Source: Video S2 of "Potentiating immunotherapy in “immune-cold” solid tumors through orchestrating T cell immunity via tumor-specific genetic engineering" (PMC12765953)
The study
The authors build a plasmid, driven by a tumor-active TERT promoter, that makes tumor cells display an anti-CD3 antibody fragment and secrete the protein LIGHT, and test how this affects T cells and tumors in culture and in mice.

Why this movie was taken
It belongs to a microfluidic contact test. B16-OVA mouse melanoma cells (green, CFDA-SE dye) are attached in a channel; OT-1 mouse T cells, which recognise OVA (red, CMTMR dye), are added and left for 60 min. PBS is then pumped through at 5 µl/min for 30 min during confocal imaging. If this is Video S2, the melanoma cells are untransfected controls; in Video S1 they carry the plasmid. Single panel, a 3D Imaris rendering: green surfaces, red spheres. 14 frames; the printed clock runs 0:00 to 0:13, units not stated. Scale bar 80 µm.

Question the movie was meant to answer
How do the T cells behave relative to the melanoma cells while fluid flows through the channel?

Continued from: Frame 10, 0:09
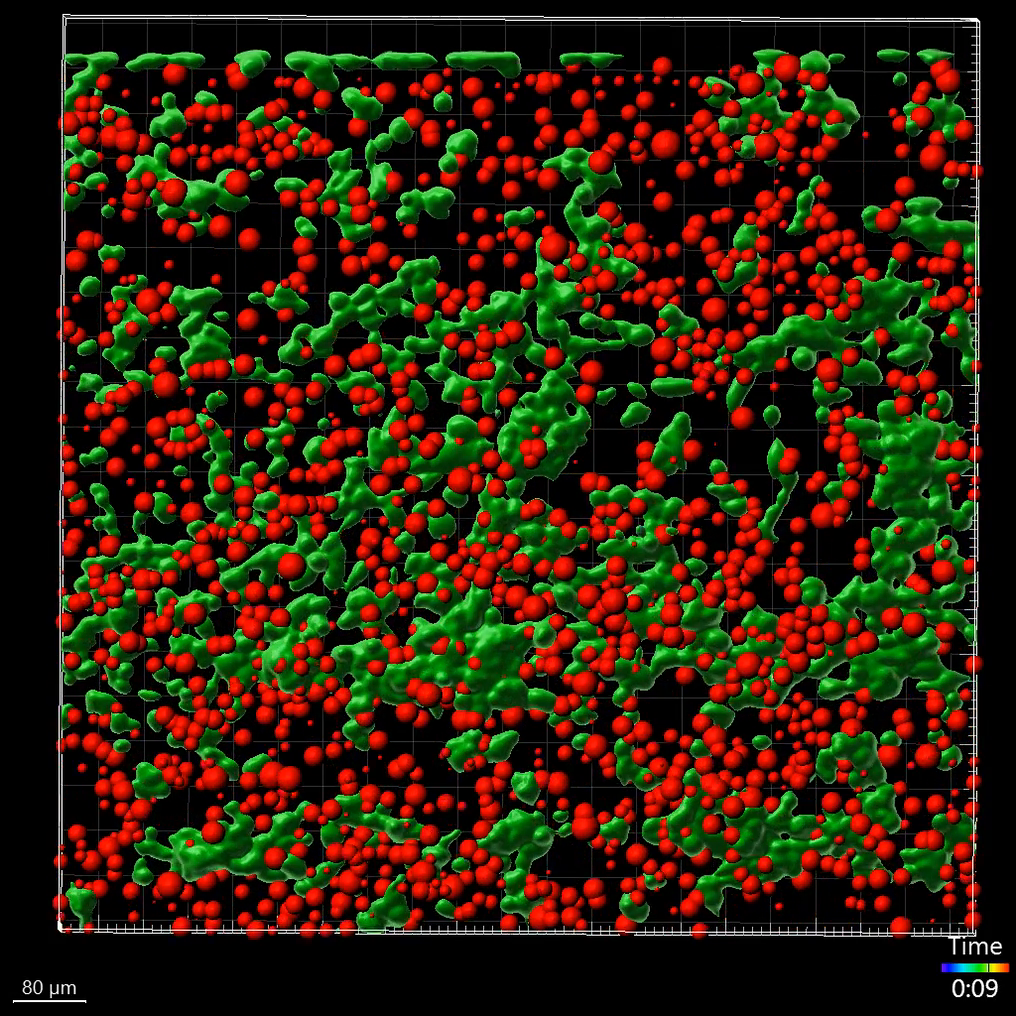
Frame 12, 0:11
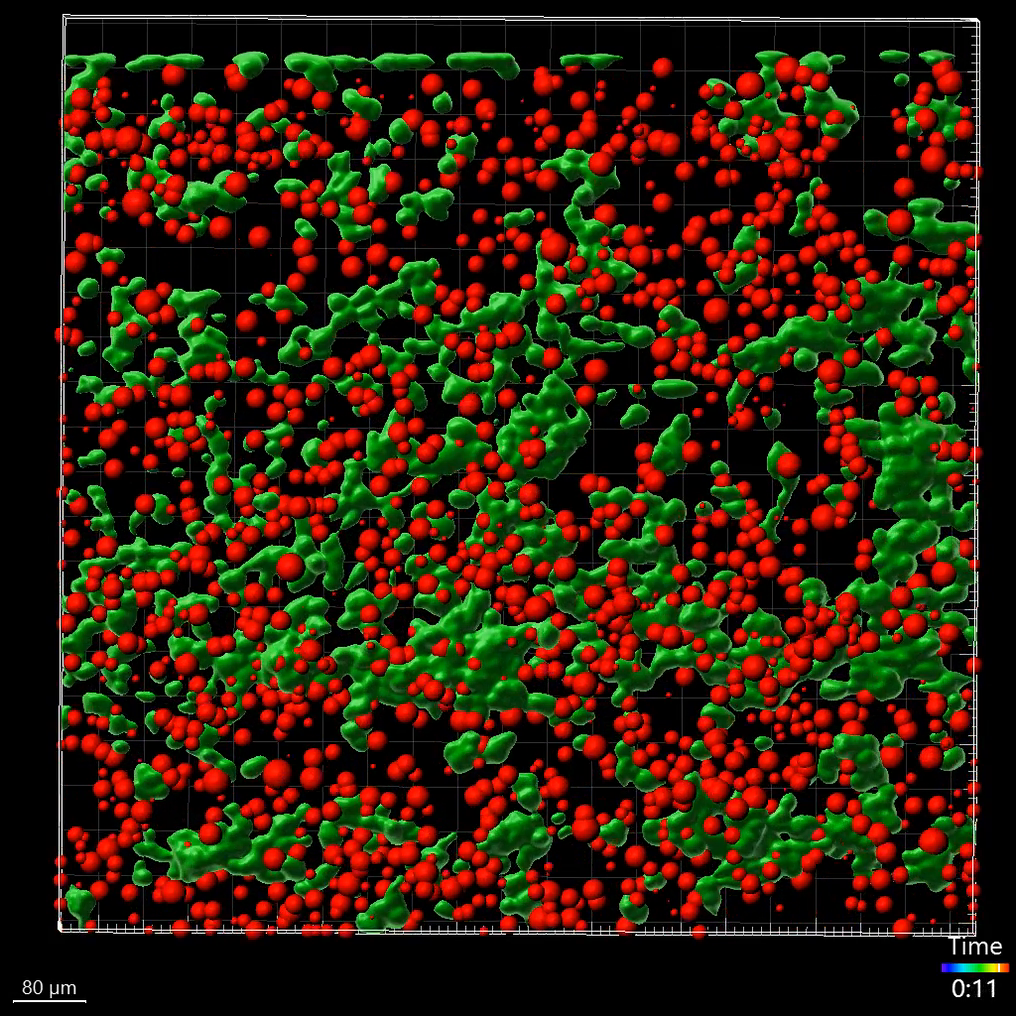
Most of the remaining T cells keep resisting flow, but retention is not rigid. Little moves at first, then a modest rearrangement comes in the second half. T cells regroup around the upper left melanoma patches, with larger spheres appearing beside them, and a few elsewhere shift by about 10–15 µm, including one on the upper right patch. In that second half, larger cells or clumps that move do so about five times as often one way along the channel as the other, typically by only about 5 µm, with no such bias across it, while the melanoma patches stay put. Weak adhesions slipping together under drag explain this better than undirected crawling, though directed crawling cannot be excluded. Most neighbours stay still and there is no clear further net loss, so a renewed wave of detachment is unlikely.

T cells on the central patch, beside the slender melanoma cell and on the large lower left network remain, yet those on open floor hold at least as well. Tumor recognition is therefore still not separable from substrate adhesion.

Large spheres split into small groups near the upper margin, while a pair beside the slender cell becomes one. Changes in both directions favour re-detection over the loosening clumps suggested earlier. The B16-OVA patches stay anchored.

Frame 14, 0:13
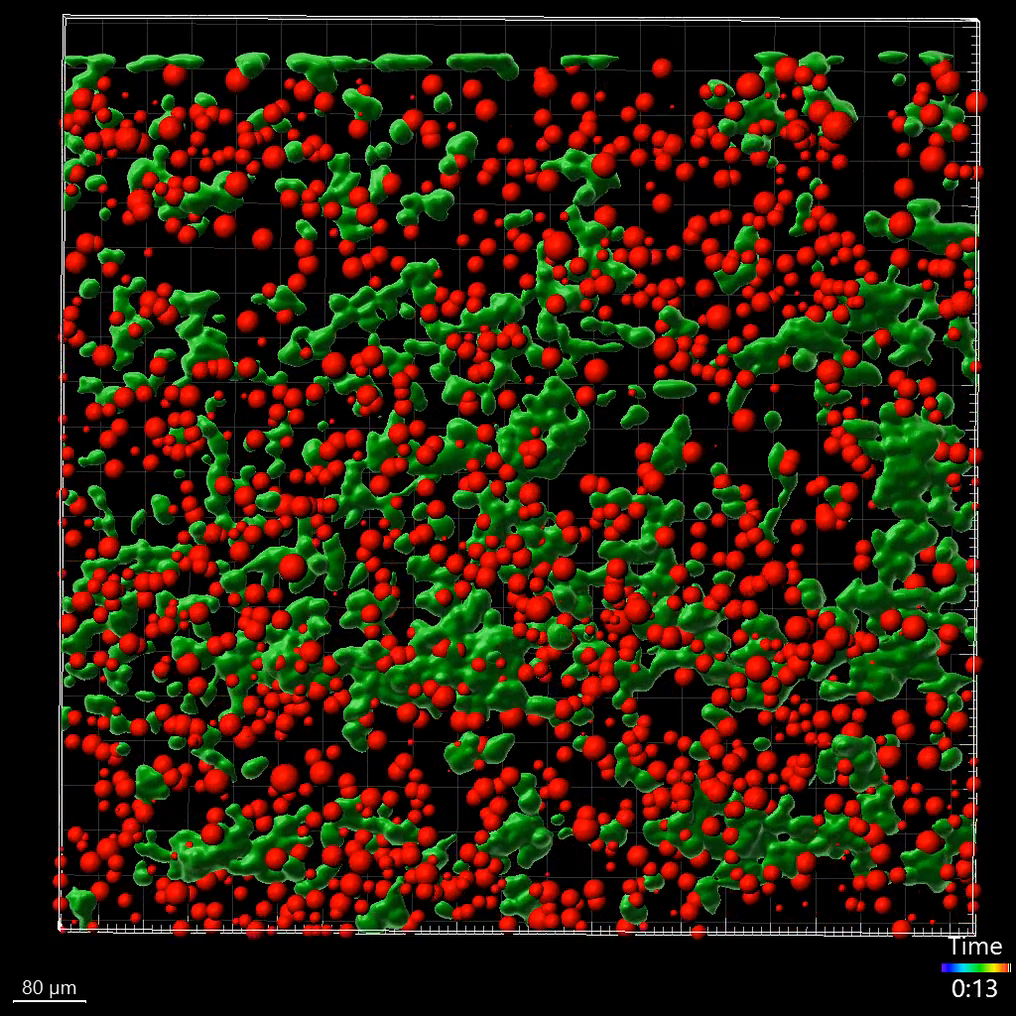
The T-cell population ends the run largely held, with only slow local loss and slippage. Most larger cells or clumps can still be matched on the central patch, beside the slender melanoma cell, on the lower left network and over open floor. T cells thin modestly between the lower central patch and the right-hand network, uncovering a little B16-OVA surface. In the last step, a small set of larger retained cells shifts a few micrometres, nearly all the same way along the channel, while the patches and most T cells stay put. Random position error would not be so one-sided; creeping downstream under drag is likely, though directed crawling remains possible.

The sphere beside the slender cell is a pair again and a large one appears on the upper right patch, supporting re-detection or local regrouping over a new wave of arrivals.

Overall, flow first exchanged many loose T cells, then roughly halved the spheres present, and left a resistant remainder. That remainder lies mostly on open floor and along patch borders; patch interiors lost a larger share than the floor did. Native TCR–LFA-1 engagement therefore remains unproven and did not give the tumor surface an advantage. From this run alone, retention cannot be credited to, or used to rule out, tumor-displayed anti-CD3.

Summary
B16-OVA melanoma cells anchor to the channel floor and can present OVA peptide on H-2Kb. OT-1 T cells that recognise it signal through CD3, and activated LFA-1 can then grip ICAM-1. Flow tests whether such contacts outlast drag.

At 0:00, after 60 min together, T cells lie densely over tumor patches and bare floor, with no enrichment on tumor. From 0:01 to 0:04 their arrangement is extensively redrawn while their number stays flat, as expected if loose cells leave and others arrive; by 0:04 cover on the patches is already falling. At 0:05 about a quarter of the spheres are lost in one step, across the whole channel. Loss then slows, and from 0:07 to 0:13 most larger cells or clumps hold from frame to frame. The few that shift move mainly one way along the channel. By 0:13 just over half of the starting spheres remain. Drag probably removed weakly held cells and left a resistant remainder, mostly on floor and along patch borders. The main melanoma patches stayed anchored, though thin parts shrank or fragmented. Sphere changes partly reflect re-detection, so cell numbers are approximate.

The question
Under flow, most T cells do not stay stably on the melanoma cells: they are exchanged (0:00–0:04), many are lost (mainly by 0:07), and a minority holds to 0:13. Some of it sits on the central patch, beside the slender melanoma cell and on the lower left network. Tumor contact does not protect: from 0:00 to 0:13 spheres over patch interiors fall by about 60–75%, depending on how patches are outlined, against about 45% on open floor. The companion movie of the same test behaves differently: T-cell spheres fall by only about 7%, and those over tumor stay nearly constant. That fits this movie being the untransfected control and the companion the anti-CD3 cells, but neither is labelled. T cells on the companion's bare floor also mostly stay, so tethering by tumor-displayed anti-CD3 cannot explain the whole difference; loading, flow and spot detection may also differ. Replicates with labelled conditions are needed.

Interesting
1. T cells are lost preferentially from tumor surfaces. From 0:05 the broad right-hand patch is sparsely occupied, while T cells persist along patch borders. Low MHC class I (known for cultured B16 cells, PMC6895810) or low ICAM-1, or stronger shear on raised tops, could explain this. Confidence is moderate for the pattern, low for the cause. Stain both molecules and map occupancy against patch height and local shear.

2. T cells on bare floor resist flow through 0:13, and early on those along the upper and lower margins stay put best. Integrin binding to adsorbed protein, or slower flow near side walls, could hold them. The small one-way shifts look like slippage, but T cells on ICAM-1 can crawl upstream in other flow chambers (PMC6527389), and flow direction is not marked. Confidence is high that some stay, low about why. Test tumor-free channels with flow-tracing beads, LFA-1 blockade, T cells of irrelevant specificity and stepped flow.

3. Melanoma sheets become thinner and more broken. Before 0:04 T-cell masking explains much of this. From 0:05 to 0:13 visible tumor surface falls about 12% although T-cell cover also falls, so masking no longer suffices; the companion loses about half as much. Dye fading and thresholding remain strong rivals to retraction or early T-cell injury. Confidence in a biological cause is low. Use raw intensities, a stable membrane reporter, a death dye and a T-cell-free flow control.

